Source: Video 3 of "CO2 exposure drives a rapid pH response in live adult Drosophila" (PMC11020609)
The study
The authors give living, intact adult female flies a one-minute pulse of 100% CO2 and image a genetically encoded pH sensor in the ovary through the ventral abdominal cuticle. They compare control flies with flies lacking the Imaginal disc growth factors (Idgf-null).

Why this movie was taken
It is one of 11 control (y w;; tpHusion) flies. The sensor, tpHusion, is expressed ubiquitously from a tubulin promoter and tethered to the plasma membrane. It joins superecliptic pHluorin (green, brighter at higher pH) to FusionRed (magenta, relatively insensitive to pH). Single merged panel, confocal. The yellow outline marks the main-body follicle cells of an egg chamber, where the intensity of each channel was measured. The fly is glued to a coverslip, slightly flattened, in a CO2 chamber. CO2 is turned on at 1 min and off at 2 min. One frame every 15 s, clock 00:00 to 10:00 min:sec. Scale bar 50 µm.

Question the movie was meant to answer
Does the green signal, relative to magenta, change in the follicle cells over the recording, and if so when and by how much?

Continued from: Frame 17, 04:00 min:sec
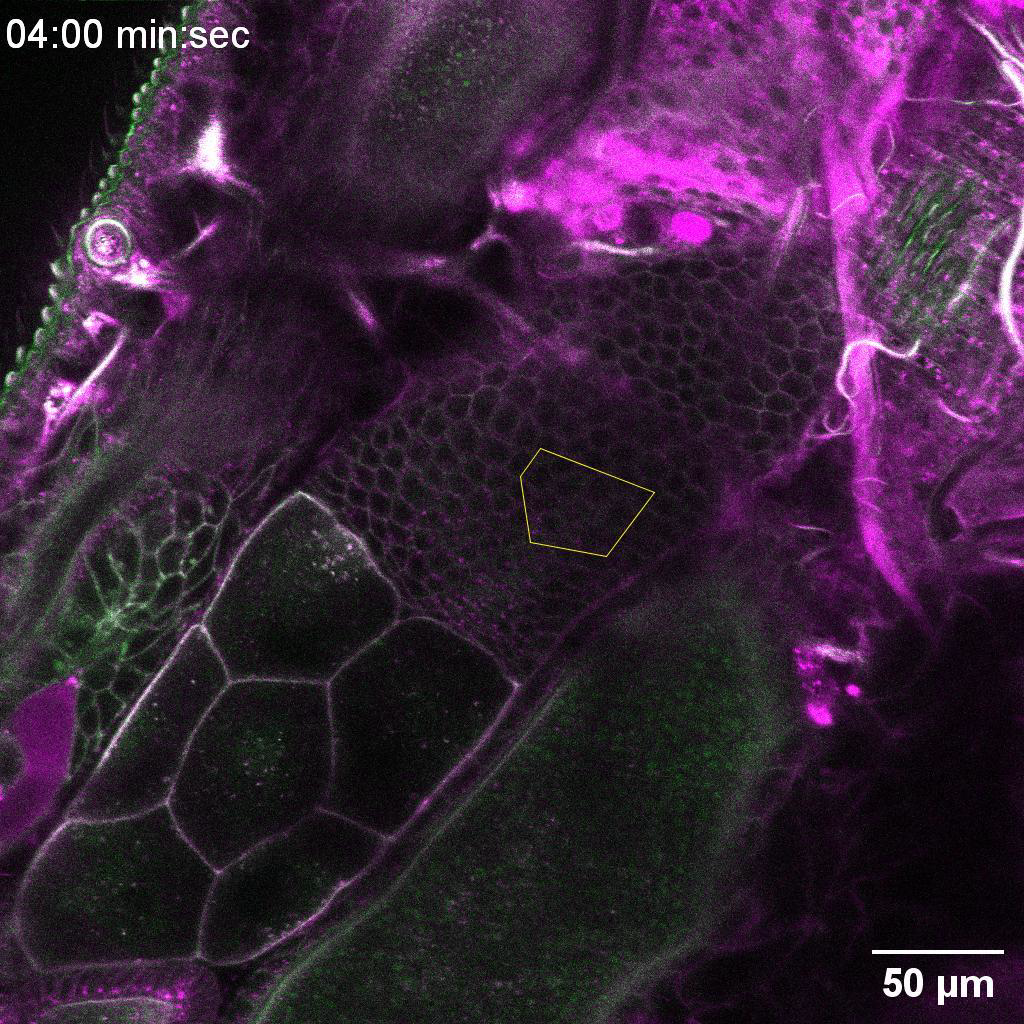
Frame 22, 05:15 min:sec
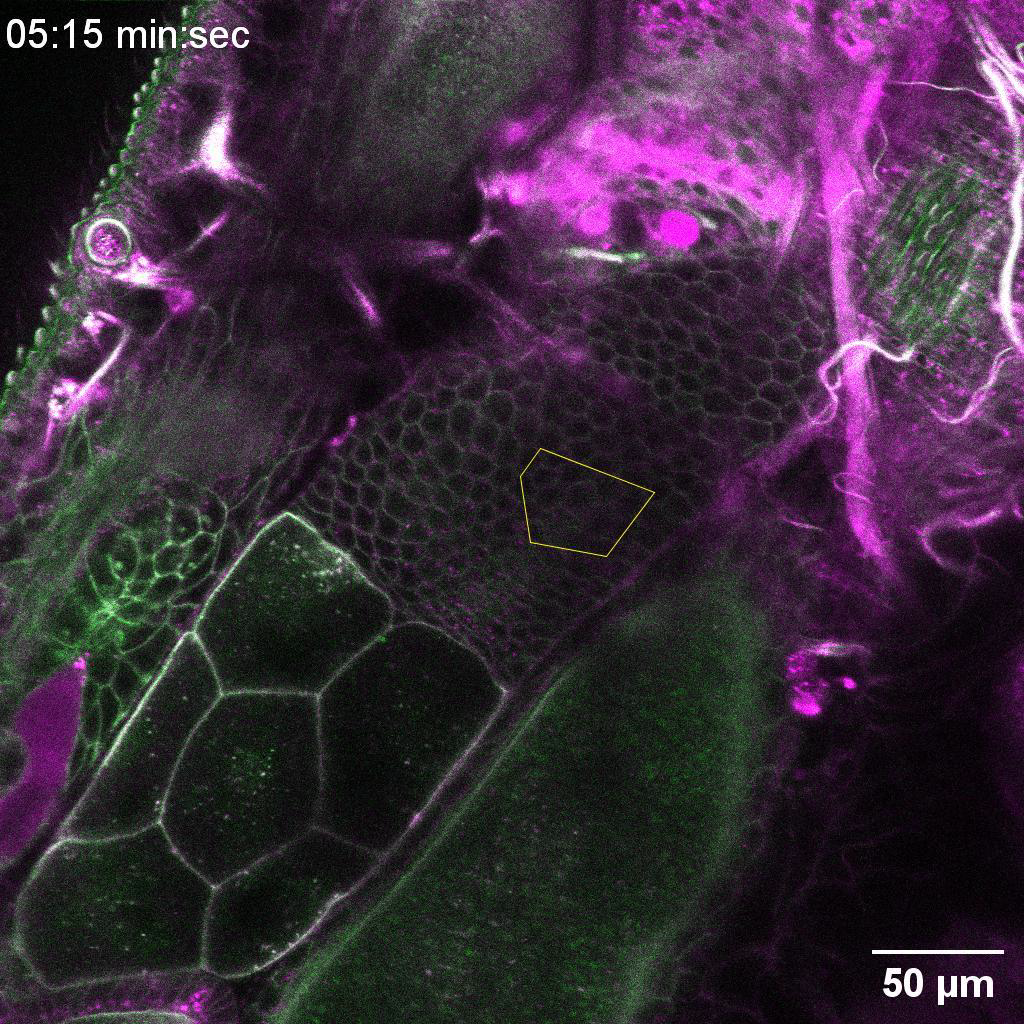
The ovary keeps regaining its normal pH, now more than three minutes after CO2 was shut off. The small epithelial cells flanking the nurse cells become strongly pHluorin-rich, and nurse-cell membranes go from near white with a FusionRed tinge to slightly pHluorin-dominated. The follicle-cell honeycomb loses its FusionRed cast, and the outlined cells follow faintly, so they have recovered further, though how completely is hard to judge by eye. The neighbouring oocyte's diffuse glow also returns, supporting a partly pH-sensitive source. Because FusionRed does not rise in step, refocusing alone is an unlikely explanation.

This rise is gradual, with no obvious overshoot, as expected if the last CO2 is clearing while acid extruders probably finish the job.

Movement is now brief and small. Between 04:15 and 04:30 the nurse-cell cluster retreats about 8 µm while a tracheal loop beside the follicle cells is displaced; by 04:45 the loop largely returns, but the cluster does so only partly. A short muscle twitch is likely.

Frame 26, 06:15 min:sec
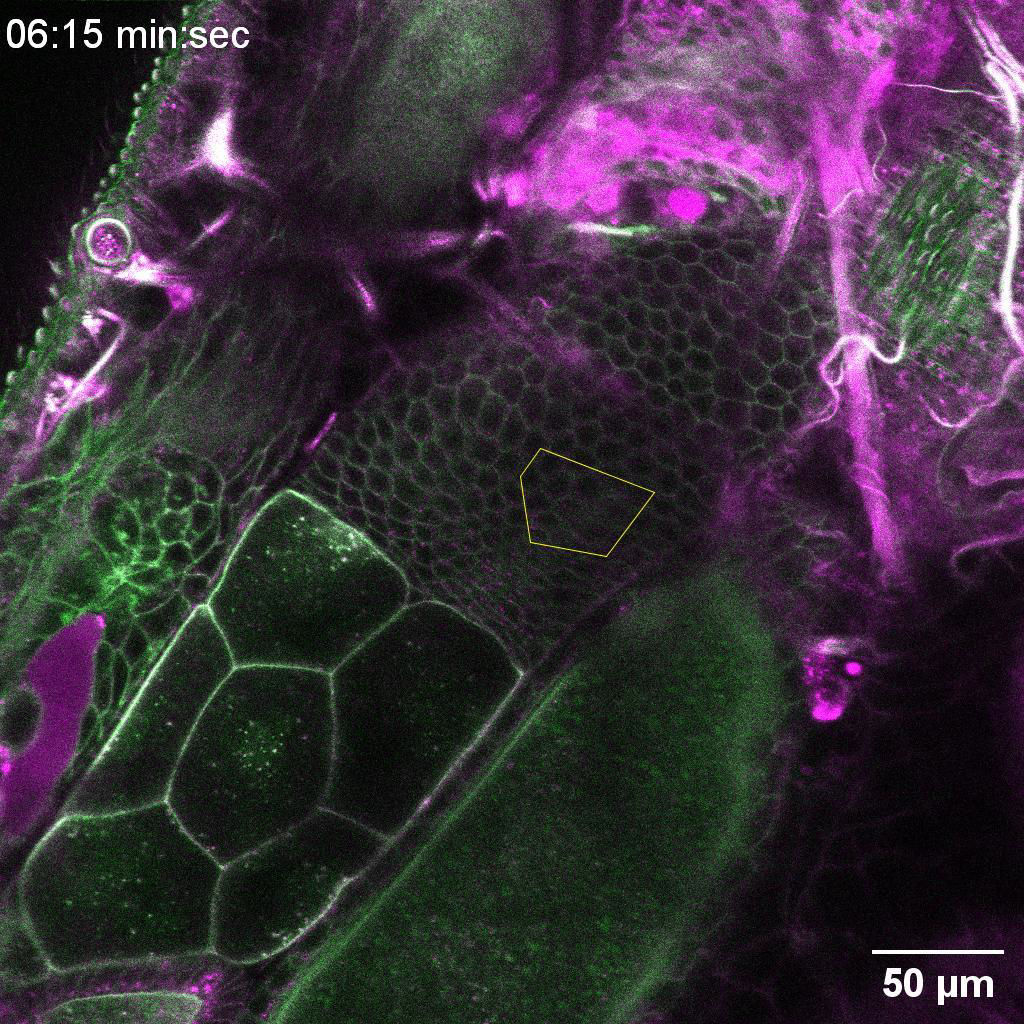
The ovary continues to recover from the acid load, more than four minutes after CO2 was shut off, but tissues now differ in pace. The outlined follicle cells have not slowed: their pHluorin relative to FusionRed goes from just over half to about 70% recovered in this minute, although their borders stay dim to the eye. The follicle-cell honeycomb gains a pHluorin tint as well. Nurse-cell membranes, slightly pHluorin-dominated at 05:15, become clearly so, yet they rise more slowly than before, and the small flanking cells change little more. Slowing is expected where residual CO2 runs out and acid extruders approach their set point, where their drive weakens; the follicle cells, which lagged, are probably catching up.

Movement continues as small steps. The nurse-cell cluster edges forward by 05:30, slips back by 05:45 as the tracheal loop is briefly displaced, then ends about 10 µm nearer its oocyte end. Its cells keep their shapes, so muscle or abdominal movement is probably carrying the chamber.

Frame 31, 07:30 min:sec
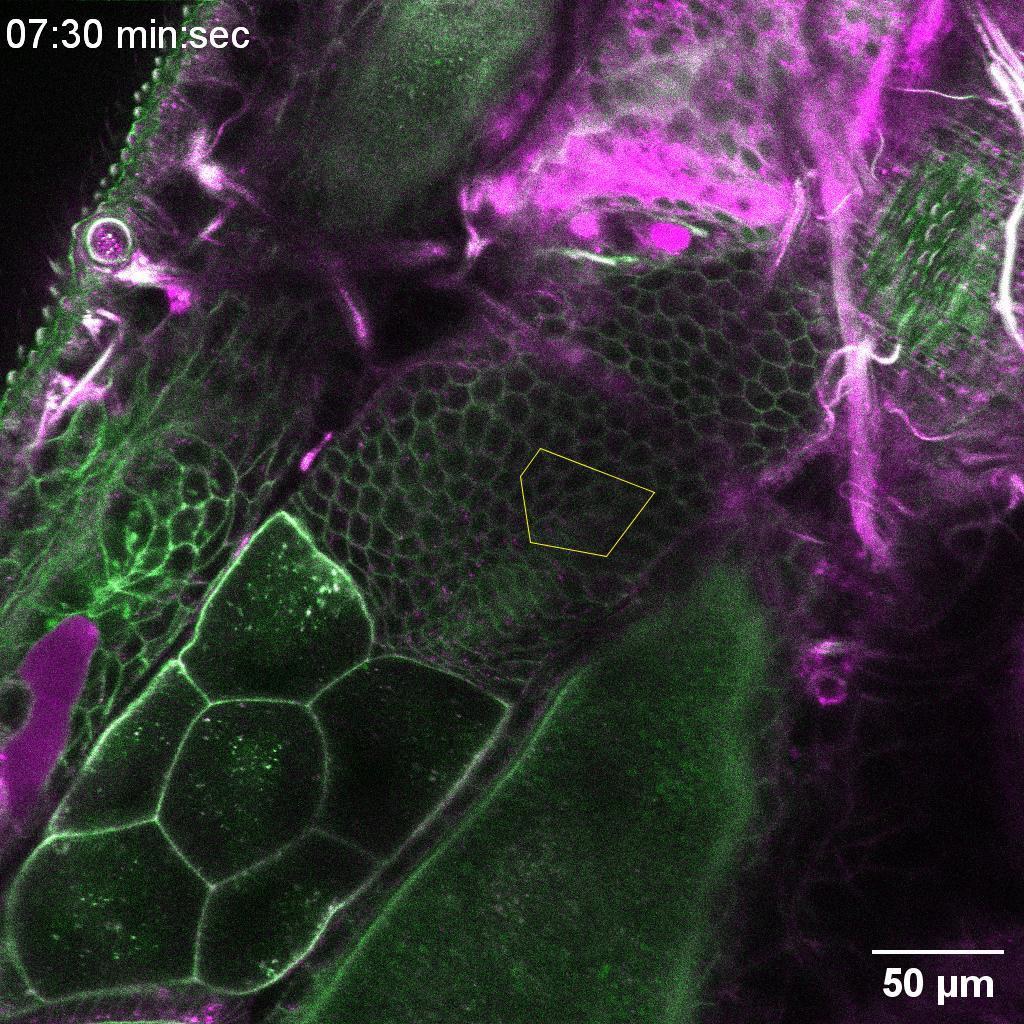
The ovary is still regaining pH, more than five minutes after CO2 was shut off. Nurse-cell membranes become pHluorin-rich, especially around the uppermost cell, and their balance returns almost to its pre-CO2 level. The outlined follicle cells look little changed but are still climbing, from about 70% to 85% recovered, at a somewhat slower pace; the honeycomb gains a similar amount. The small flanking cells stay bright with a small further gain. Germline and soma are probably converging on resting pH as acid extruders approach their set point, with the follicle cells arriving later. Refocusing contributes locally, particularly to the new pHluorin haze over the elongated follicle cells beside the nurse cells.

The nurse-cell cluster advances slightly until 06:45, then retreats from its oocyte end by about 15 µm. The uppermost cell becomes more pointed as its shoulders slide back farther than its tip, so this movement deforms the chamber as well as carrying it. Muscle squeezing probably contributes, though tilt could too.

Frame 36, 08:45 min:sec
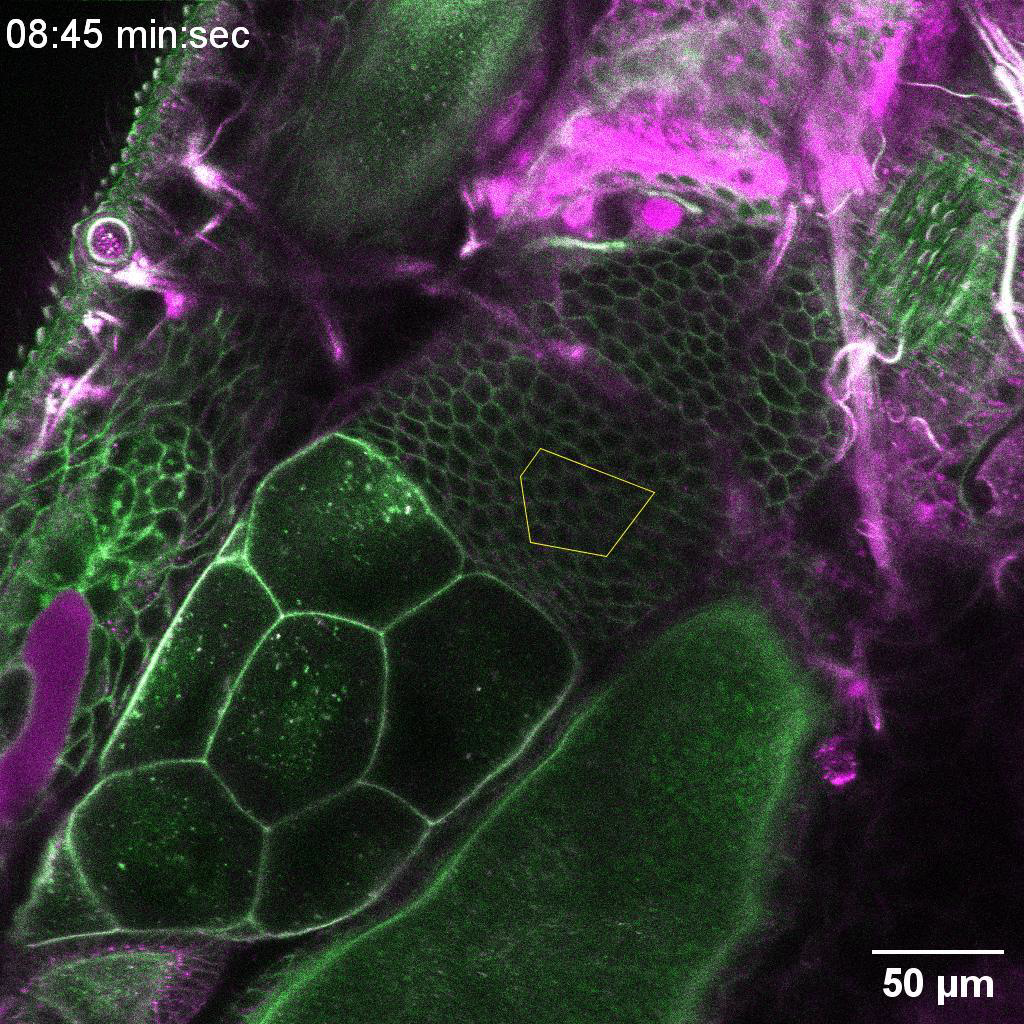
The ovary is reaching its pH plateau, nearly seven minutes after CO2 was shut off. In the outlined follicle cells pHluorin relative to FusionRed regains its pre-CO2 level at about 08:15 to 08:30. Much of this last rise, however, comes from FusionRed fading by about 8%; pHluorin itself gains only a few per cent and remains just below its starting brightness. Nurse-cell membranes stay pHluorin-rich with little further gain. That fits acid extrusion now nearly balancing normal acid production, although fading FusionRed means that a matched ratio does not prove a full return to baseline.

Movement dominates instead. The nurse-cell cluster creeps about 10 µm toward its oocyte end until 08:30, then surges another 25 µm or so by 08:45, and a younger chamber follows. The uppermost cell's pointed end broadens into a dome, the nearby follicle cells look narrower and more tightly packed, and the neighbouring oocyte's end becomes rounded. Muscle squeezing of soft tissue probably explains this, though the chamber may also be tilting. The fixed outline again samples different cells.

The cluster has also had quiet spells without CO2, which urges caution about the earlier pause, but none stilled the whole field as completely.

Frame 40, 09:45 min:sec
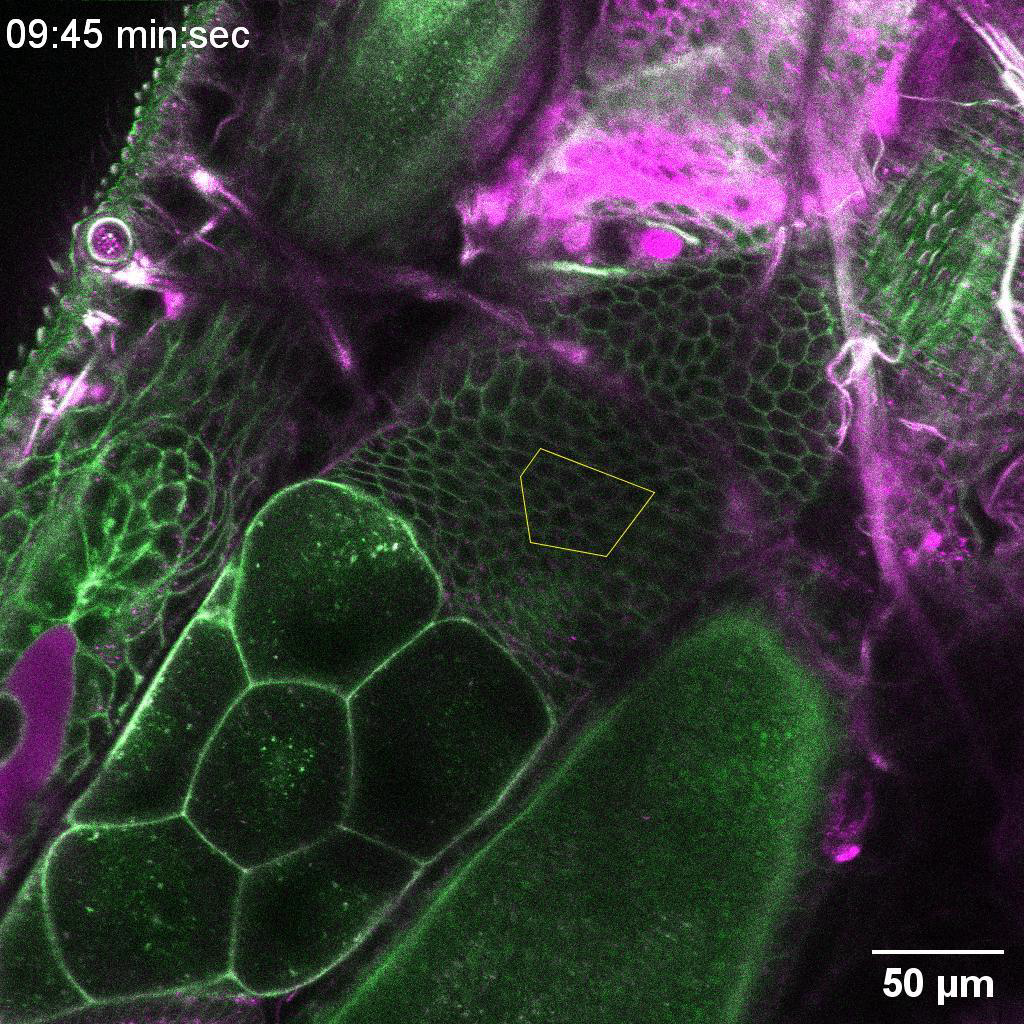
The ovary stays at its pH plateau while muscle probably continues to move it. The outlined follicle cells and the wider honeycomb show no lasting shift in pHluorin relative to FusionRed. Nurse-cell membranes remain pHluorin-rich, at most slightly more so along the chamber's outer edge, where changing depth could contribute. Persistence of this balance through large movements supports a stable pH.

The nurse-cell cluster completes its forward surge by 09:00, its tip advancing another 14 µm or so as the chamber's outer edge puckers. The tip then recoils by more than 25 µm by 09:15 and more slowly to 09:30, leaving the uppermost cell flattened. By 09:45 its tip has nearly stopped while its rear border draws back, so the cell lengthens again. This sequence suggests a contraction wave that compresses soft germline cells, then releases or pulls them, though tilt could exaggerate the shape change. Follicle cells beside the tip become stretched as it retreats, suggesting mechanical coupling within the chamber.

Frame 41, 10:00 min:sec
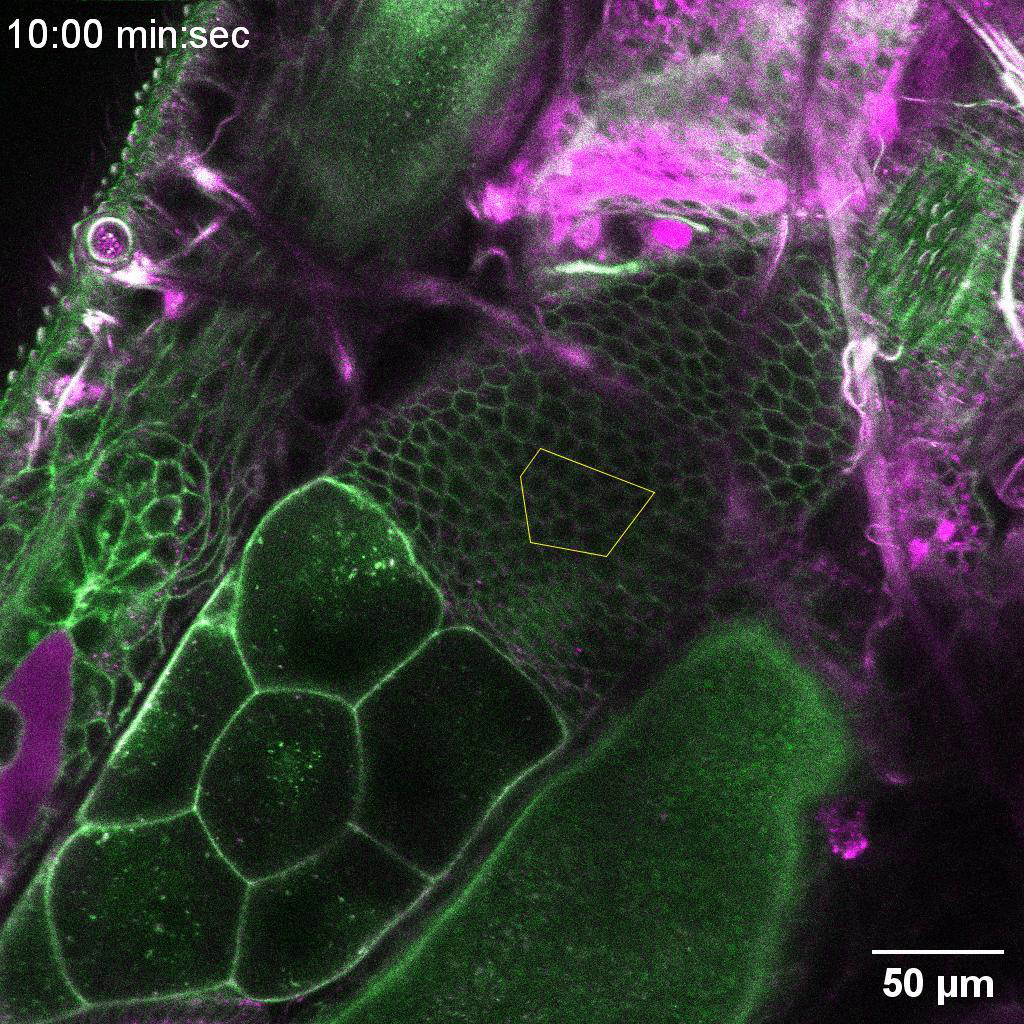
The ovary ends the recording at its pH plateau, still being moved. pHluorin relative to FusionRed does not shift clearly in the outlined follicle cells, the wider honeycomb or the nurse cells. Over the whole recording, the outlined follicle cells lost about two-thirds of that balance as displayed, reached their minimum as CO2 was shut off, and climbed back over some six minutes. They end about 6% above their starting balance, but only because FusionRed has faded by about 14%; pHluorin ends slightly below where it began. Whether pH itself is fully restored therefore remains open.

The squeezing pattern changes again. Follicle cells beside the nurse-cell tip, stretched at 09:45, regain rounder outlines as the uppermost nurse cell becomes pointed, suggesting elastic recoil once tension is released. Most of the nurse-cell cluster shifts only about 5 µm sideways and back. Meanwhile the neighbouring oocyte's end bulges and its flank becomes indented, and follicle cells beyond the outlined chamber elongate obliquely. Muscle contraction has probably moved to neighbouring parts of the ovary, though tilt could contribute.

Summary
The ovary's cells normally hold pH steady by balancing acid production with buffering and acid extrusion. CO2 probably arrives through tracheae, crosses membranes and forms carbonic acid faster than cells can compensate. From 00:00 to 00:45 pHluorin relative to FusionRed was flat everywhere. At 01:00, as CO2 came on, it had dropped by about a quarter in nurse cells, oocyte and small flanking cells but only about 6% in the outlined follicle cells, probably because they were scanned earlier in the frame. The outlined cells fell nearly 40% by 01:15 and levelled off at about a third of baseline at 02:00, while FusionRed persisted. Recovery began by 02:15 in all tissues together. Nurse cells and small flanking cells were about half recovered by 04:00, the outlined follicle cells about an hour-hand's step later, near 05:00; they regained their starting ratio by about 08:30 and then plateaued. CO2 clearance probably set the pace, with acid extruders helping. Probable muscle contractions carried and deformed the chambers, most strongly around CO2 onset and after 08:30, with a near standstill around 01:45 to 02:00.

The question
Yes. In the outlined follicle cells pHluorin relative to FusionRed falls within 15 s of CO2 onset, from about 1.15 to 0.71 at 01:15 and 0.38 at 02:00, a loss of about two-thirds in displayed brightness and more if background is removed. It starts rising by 02:15 and is about 12% recovered at 02:45, 38% at 04:00, 53% at 05:15, 70% at 06:15 and 86% at 07:30, then reaches about 1.2 at the end. Compare 00:00 with 01:15 and 02:00 for the fall, 02:45 to 07:30 for recovery, and 08:45 to 10:00 for the plateau. The cells are faint and slide under a fixed outline, and these ratios come from a merged, display-scaled movie, so absolute pH needs raw channels and calibration. Three other control flies also reach their minimum at 02:00 and are rising by 02:15. Control flies alone say nothing about Idgf's role.

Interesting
1. The final ratio exceeds baseline, by about 6% in the outlined cells, but pHluorin itself does not: it ends about 6% below its start while FusionRed fades by about 14%. FusionRed fades in the cuticle region and body wall too, so bleaching probably explains the excess rather than a real pH overshoot. The ratio ends higher in three other control flies as well, alongside lower FusionRed. Confidence: moderate. Test with a no-CO2 control and bleach correction.

2. Recovery starts together everywhere but differs modestly in pace. The small flanking cells and nurse cells reach half recovery around a minute before the outlined follicle cells, although the former look far ahead by eye because their resting pHluorin is brighter. Tracheal supply, cell size, transporters or out-of-focus haze could explain the lag. Confidence: moderate for the simultaneous start, low for the cause. Test with volume imaging and cell-type-specific transporter knockdown.

3. The ovary nearly stops moving during CO2, most completely from 01:45 to 02:00, and restarts after shut-off. Three other control flies also fall quiet towards the end of the pulse and move again by about 02:30, which supports suppression of movement by CO2. Ovary muscles contract with their own myogenic rhythm, and the ovary's sheath lacks detectable glutamate receptors (PMC1526757), so blocked glutamate transmission is unlikely there; direct muscle effects or body-wall paralysis remain possible. Confidence: moderate for the effect, low for the mechanism. One frame per 15 s also misses individual contractions. Test with faster imaging, muscle calcium and a nitrogen control.

